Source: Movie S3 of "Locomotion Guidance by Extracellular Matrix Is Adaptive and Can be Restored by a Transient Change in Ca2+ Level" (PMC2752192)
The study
The authors film keratocytes, fast-crawling cells from goldfish scales, on glass coated with fibronectin, either in 10 µm-wide trails or uniformly. They ask how the substrate guides crawling and what role intracellular calcium plays, using light to release calcium from a caged compound (NP-EGTA) inside the cells.

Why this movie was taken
It is the mock photolysis control for the calcium uncaging experiments. The text describes it alongside uncaging on uniform fibronectin, so that is probably the substrate here, but the caption does not say. What the mock treatment consisted of is not spelled out. One cell is shown in two panels: left, apparently DIC; right, apparently pseudo-coloured calcium imaging (Calcium Green-1 intensity or Fura Red ratio; which one, and the colour scale, are not stated). Images were taken every 3 s. The printed clock (min:sec) runs from -0:03 to 4:24, with mock photolysis at 0:00. Scale bar 10 µm.

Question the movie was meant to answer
How do the cell's speed and direction of movement compare before and after mock photolysis?

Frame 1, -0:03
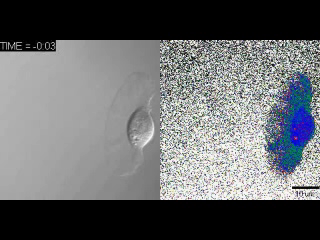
The keratocyte is a fish-skin epithelial cell built to glide: a broad, thin lamellipodium leads, and a rounded body holding the nucleus and most organelles rides behind. In keratocytes generally, actin polymerises at the leading edge while adhesions grip the fibronectin, and myosin II contraction at the rear and flanks hauls the body along and frees old attachments. Calcium can enter or be released to tune that contraction and adhesion turnover, so a sudden rise might alter speed or heading. This control asks whether the cell changes course when the mock treatment is given, without the intended calcium release.

Three seconds before that, the cell is already polarised. Its faint, smoothly arched lamellipodium lies to one side of the spindle-shaped body, and drawn-out strands run from both ends of the body along the rear margin, probably under tension where the trailing edge is still attached. This shape predicts travel lamellipodium-first, though one frame cannot show motion. The calcium signal differs between the body and the lamellipodium, but the thin sheet gives little dye signal and a noisy reading, so I would not call this a true calcium gradient. With no colour scale, it serves only as the baseline for later frames.

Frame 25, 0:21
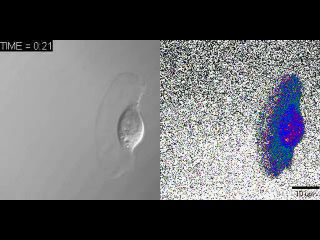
The keratocyte glides steadily, lamellipodium first, as its shape predicted, and the mock light leaves no visible mark on its course. Front and body each advance about 3.5 µm in 24 s, roughly 9 µm/min, so protrusion and rear retraction are balanced. Actin assembly at the front is probably matched by myosin-driven hauling and adhesion release behind. The strand at one end of the body is drawn in and shortened as that flank moves forward, consistent with rear attachments giving way. The light bands at 0:00 span the whole field, so they probably mark when light came on during the scan, not which part of the cell was exposed. No pause, collapse or turn follows; a single earlier timepoint cannot establish the prior speed.

The calcium readout is near baseline at 0:03, then shifts across the whole cell. The change starts at about 0:12, peaks at 0:15 to 0:18 in the body, both flanks and the front, and is fading by 0:21. In the study's uncaging movie the readout jumps in the same image as the flash, so this delay argues against sudden uncaging. A modest spontaneous calcium change, a late response to the light or a display or focus shift could explain it; without a scale its direction is unknown. The glide continues through it.

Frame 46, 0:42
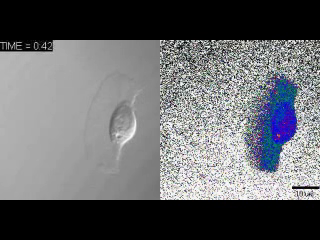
The keratocyte keeps gliding steadily, with no delayed change of course after the mock treatment. Its front advances about 3.5 to 4 µm in 21 s, while its body moves just under 3 µm forward and a little over 1 µm toward one flank, for a total near 9 µm/min, close to the earlier rate and without a pause. The opposite flank draws in by about 2 µm. Between the body and that retracting flank, the rear margin narrows into a straight strand, while another strand still trails from the body's other end. Attachments at the two sides are probably under tension and releasing unevenly, which could give this sideways drift without a calcium trigger.

The cell-wide shift in the calcium readout that peaked at 0:15 is over by 0:24, and later body changes stay small. A change lasting only about 10 s without a visible effect on crawling was probably too weak or too brief to reset adhesion or contraction, if it was calcium at all. One tiny distinct spot persists at the granular end of the body and travels with it, suggesting an organelle or trapped dye rather than a calcium event.

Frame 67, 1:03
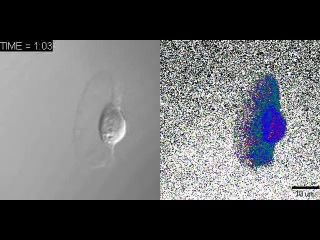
The keratocyte keeps a steady, nearly straight glide while clearing old attachments at its rear. Its front advances about 4 µm and its body just under 4 µm in 21 s, or 11 to 12 µm/min. That is at most slightly faster than before and close to measurement error, so protrusion and body hauling remain matched, and the earlier sideways drift barely continues.

The strand trailing behind one end of the body shortens progressively and is swept up against the flank, moving forward farther than the body itself. Old adhesions there have probably given way, letting elastic tension and myosin II contraction pull the strand in. At the other end, the flank stays joined to the body by a strand that has thinned, probably under continuing tension. The body has become a little shorter and rounder, consistent with less pull along its long axis.

The calcium signal in the body wavers only slightly, with no cell-wide transient, so this release looks like ordinary crawling rather than a calcium-triggered event.

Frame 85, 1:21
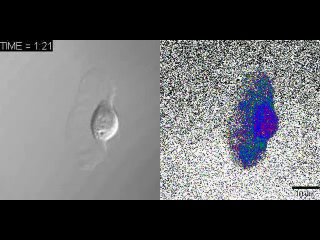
The keratocyte keeps its speed and heading, but its protruding front has become less uniform. Front centre and body each advance about 3 µm in 18 s, near 10 µm/min, so the apparent slight speed-up earlier was probably measurement error. The body again drifts about 1 µm toward one flank.

The once smooth leading edge turns wavy from about 1:12, with a shallow notch between the centre and the flank toward which the body drifts; the edge near that flank advances less. Actin assembly or adhesion there has probably weakened briefly, though a local fold or ruffle would look similar. At the opposite flank, the strand linked to the body shortens and tilts forward while the thin sheet there wrinkles, consistent with slack membrane and cortex being gathered as rear adhesions release.

The calcium readout creeps in the body from about 1:15, in the same sense as the shift at 0:15 but smaller, while the thin sheet changes little. The notch had already begun to form by then, so local mechanics remain the simpler explanation.

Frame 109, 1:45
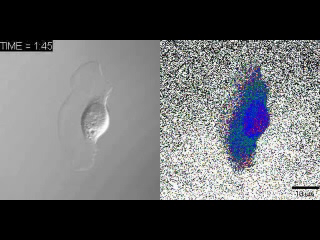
The keratocyte holds its heading and keeps gliding while its protruding front divides into two lobes. Body and main front advance about 3.5 µm in 24 s, near 9 µm/min, barely below the earlier rate and within measurement error. The body still drifts nearly 1 µm toward the flank beyond the notch, most of it before about 1:39.

The shallow notch deepens because its base hardly advances while the edge on both sides moves on. The flank beyond it bulges as a rounded lobe, pushing forward and roughly 2 to 3 µm outward. That flank is therefore not weak; the earlier slowdown now looks confined to the notch, where actin assembly may be reduced or membrane held by a local attachment.

Behind this lobe, the tip of the rear strand lags while the body moves away, probably pinned by a persistent adhesion. At the opposite flank, the rear margin sweeps forward and straightens into a thin strand, suggesting renewed tension.

The small calcium shift in the body peaks at 1:24, reaching one flank weakly, and is gone by 1:27. Afterward the readout only flickers while the lobes keep growing, so it hardly explains the reshaping.

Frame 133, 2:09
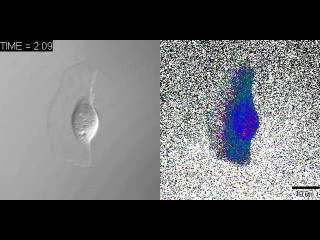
The keratocyte heals the split in its front and returns to a single broad arc, without altering its glide. Body and main front each advance about 4 µm in 24 s, between 9 and 10 µm/min, with almost no sideways drift. The notch base moves about 5 µm and catches up with the lobes beside it. Actin assembly or adhesion there has probably recovered, or a local restraint has let go, so the notch was a temporary lag rather than the start of a turn.

Behind the former lobe, the protruding strand tip shortens from about 1:51 and is absorbed by 2:09, leaving a nearly straight rear margin between body and flank. Its adhesion has probably yielded, with elastic recoil and myosin contraction taking up the slack. The opposite flank draws in by nearly 2 µm and its edge wrinkles, as expected when rear membrane and cortex are gathered in.

Calcium still only flickers, so these repairs proceed without a detectable cell-wide transient.

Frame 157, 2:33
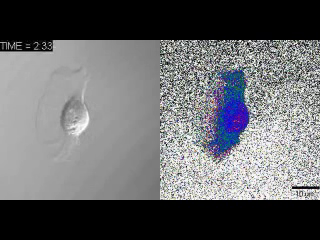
The keratocyte lets go of a rear corner abruptly, and its body surges forward as it does. Front and body advance almost 4 µm in 24 s, still near 10 µm/min on average, but the body runs at only about 7 µm/min until 2:27 and at roughly twice that during the release. From about 2:21 the flank already wrinkled at 2:09 folds further, and its leading edge curls in toward the body. Its rear corner creeps until 2:27, then sweeps forward by 2:33, leaving a narrow flap and an oblique rear margin. Probably, weakened protrusion left this flank poorly spread, and its last rear adhesions failed under myosin-driven and elastic tension; the surge suggests they had been holding the body back.

The body responds as expected when one pull is lost: it shortens and rounds, and shifts about 1.5 µm toward the opposite flank, nearly all during that final release. The opposite flank stays joined by a taut rear strand, while its outer edge draws in about 2 µm and folds.

Calcium shows no cell-wide transient around the release, so local adhesion failure is the simpler explanation, though a weak local or very brief rise could be missed.

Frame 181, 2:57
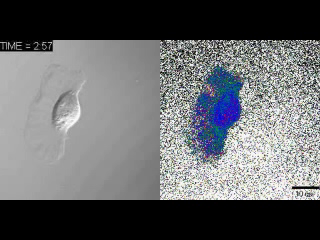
The keratocyte rebuilds the flank that collapsed as its body settles after the release. The body moves about 3 µm forward and 2 µm toward the still-tethered flank in 24 s, about 9 µm/min on average. The movement is front-loaded: the surge of the release carries on to about 2:39 and the sideways shift to about 2:45, after which the body slows.

From about 2:45 the curled edge of the released flank spreads outward, and by 2:57 it is a rounded lobe with faint wrinkles, continuous with the front, which has absorbed the narrow flap. Actin-driven protrusion and new adhesion have probably resumed there, so the collapse was temporary. Nearer the tethered flank, a shallow notch forms where the edge barely advances while the front on the released side gains about 4 µm. As at the earlier notch, this is probably a local lag. The tethered flank's strand shortens as the body approaches it.

Between 2:51 and 2:57 the calcium readout becomes clearer across the lamellipodium and shifts slightly in the body, opposite in sense to the change at 0:15. A modest calcium change is possible, but a thicker sheet or altered focus could do this; the next frames must show whether it persists.

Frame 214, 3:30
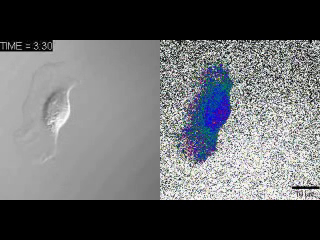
The keratocyte's body drags while its front splits again, then begins to catch up. The body advances nearly 4 µm in 33 s, about 7 µm/min, but unevenly: until about 3:18 it creeps at roughly 5 µm/min, half its usual pace, and from about 3:21 it speeds up sharply. The heading holds, and the drift toward the tethered flank stops.

The notch near that flank fills into a smooth arc as its edge advances about 4 µm, so it too was only a temporary lag. A new indentation then deepens between the main front and the rebuilt lobe, where the edge barely moves. The lobe still pushes forward but looks folded, so it is probably loosely spread or weakly attached.

At the rear, both ends of the body are drawn into strands whose tips lag, and the body lengthens during the slow spell. Persistent adhesions probably hold these tips and add the drag that slows the body. The tip beside the tethered flank starts to creep forward as the body speeds up, consistent with those adhesions beginning to yield.

The clearer lamellipodial calcium readout fades by about 3:12, so it was not a sustained change. At 3:09 to 3:12 the readout shifts the other way, clearest at the body's rear and weaker in the sheet, and reverts by 3:15; it is smaller than the shift at 0:15.

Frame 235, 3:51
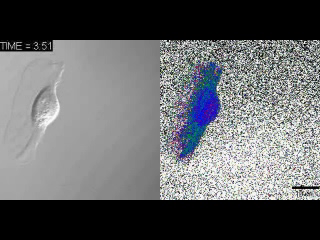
The keratocyte frees its lagging rear and keeps up its regained pace. The tip beside the tethered flank springs forward between 3:30 and 3:33, probably as its last adhesion fails under myosin-driven and elastic tension, leaving a straight strand from body to flank. The body had already begun to speed up several seconds earlier, as that tip started to creep, so the spring completes the release rather than starting the recovery. The body advances about 4 µm in 21 s, or 11 µm/min, about twice its pace in the slow spell, which supports the idea that rear adhesions were adding drag without proving it.

The rebuilt flank follows more gradually, mostly after 3:39. Its rear margin sweeps forward about 7 µm, nearly twice the body's advance, and narrows the flank into an oblique, folded strip. Meanwhile the front indentation fills, restoring one continuous arc by 3:51; protrusion or spreading there has probably recovered.

The body's small calcium patch varies from frame to frame without spreading, so neither release accompanies a detectable cell-wide transient. The clearer readout in the narrowed flank could reflect a thicker sheet holding more indicator.

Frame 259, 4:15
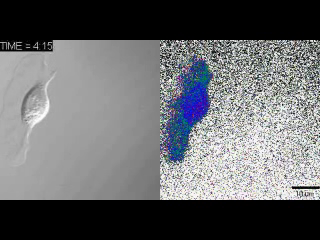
The keratocyte respreads its folded flank and holds its pace, more than four minutes after the mock treatment. The body advances about 4 µm in 24 s, near 10 µm/min, and drifts about 1 µm toward the tethered flank. The visible front keeps up, though part of it is leaving the field.

From about 3:57 the oblique strip left by the last rear release opens out, and by 4:15 it ends in a rounded lobe about 2 µm farther outward. Renewed actin protrusion and adhesion probably drive this, so the flank is cycling between collapse and recovery.

At the tethered flank, the thin sheet spreads slightly outward while its rear margin pulls forward from the strand, leaving the strand's tip as a free-standing spike by about 4:03. The tip shortens inward but advances less than the body, so a remaining adhesion probably drags on it.

The body's calcium patches flicker without spreading, again with no cell-wide transient.

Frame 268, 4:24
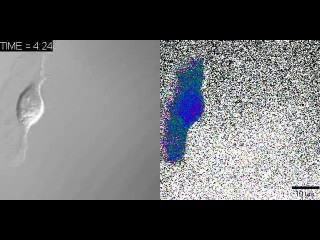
The keratocyte frees its last visible lagging tip and ends the movie still gliding on nearly the same heading. Its body advances almost 2 µm in 9 s, about 13 µm/min, within error of its earlier pace over so short a time; much of the front has left the field.

At the tethered flank, the free-standing spike shortens to a small nub over these frames, its tip now moving forward and inward farther than the body. The adhesion suspected at 4:15 has probably yielded, letting cortical tension and myosin contraction absorb it. At the opposite flank, the lobe's rear corner hardly advances as the body moves on, so its new attachments probably hold and begin another lag.

Calcium shows no cell-wide transient in these last frames. Over more than four minutes after mock treatment, this cell repeatedly reshaped its flanks, and its pace rose and sagged around rear releases, yet it returned each time to about 10 µm/min without a lasting turn, suggesting intrinsic crawling mechanics. With only one pre-treatment timepoint, however, a strict before-and-after speed comparison is impossible here.

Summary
The keratocyte crawls by pushing a thin lamellipodium forward while its rear lets go of the fibronectin. In keratocytes generally, actin assembly drives the front and actomyosin contraction retracts the rear (PMC6050267). Here the cell body ended about 41 µm from its start after 4 min 27 s, averaging about 9 µm/min. Its shape kept changing. The front notched from about 1:12 and healed by 2:09; later indentations near 2:57 and 3:30 also filled. One flank folded and released its rear corner by 2:33, respread by 2:57, narrowed again by 3:51 and reopened by 4:15. Pace followed the rear: the body surged to about 16 µm/min between 2:27 and 2:39 as the corner let go, crept at about 5 µm/min from 2:51 to 3:18 while strand tips lagged, and sped up from about 3:21 as one tip began to yield, springing in by 3:33. Protrusion and rear release were thus uneven locally but balanced over time. The calcium readout shifted briefly across the whole cell from about 0:12 to 0:21, peaking near 0:15. Smaller, shorter shifts came near 1:24 and 3:09, and a clearer lamellipodial signal near 2:57 faded by 3:12.

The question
The movie answers partly. After mock photolysis the cell kept its course: successive stretches between the frames at -0:03, 1:03, 2:09, 3:30 and 4:24 give about 9, 9, 8 and 11 µm/min. Heading stayed within roughly 15° overall, bending mildly toward the tethered flank from 2:09 to 3:30 and straightening afterward. No pause or turn followed 0:00, even during the calcium readout's shift at 0:15. In the study's uncaging movie, by contrast, the readout jumps in the same image as the flash, and that cell later reorients. The delayed shift here may be spontaneous or a display or focus effect, but a late response to the light cannot be excluded. The "before" half is nearly missing, because -0:03 is the only earlier timepoint; the cell's polarised shape then merely fits its later direction. One cell, and a mock treatment not spelled out, also limit the conclusion.

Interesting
1. *Rear release may set pace and steer the cell.* The body surged and shifted 2 to 3 µm toward the opposite flank between 2:27 and 2:39, and the path bent mildly. Unequal pull from the two sides could cause this. In other keratocytes, removing stress fibres slows crawling and upsets its left-right balance (PMC6050267). Confidence is moderate for the association and low for cause. Traction force microscopy, or laser cutting of one rear strand, would test it.

2. *Front notches repair themselves.* The edge stalled locally, then caught up, without turning the cell. Local actin loss, weak adhesion or a snag could each explain this. I am confident of the recovery, not the mechanism. Imaging labelled actin and adhesion proteins, with interference reflection, would separate them.

3. *Calcium readout and crawling were uncoupled.* The largest readout shift, at 0:15, left the glide unchanged, while the rear releases at 2:33 and 3:33 came without a detected transient. In other keratocyte studies, stuck rears can trigger calcium entry through stretch-activated channels; here tension and adhesion failure may have sufficed. Confidence is low to moderate, since noise and 3 s sampling could hide brief or local rises, and the shift is uncalibrated. Faster calibrated imaging, with calcium buffering or channel block, would test it.

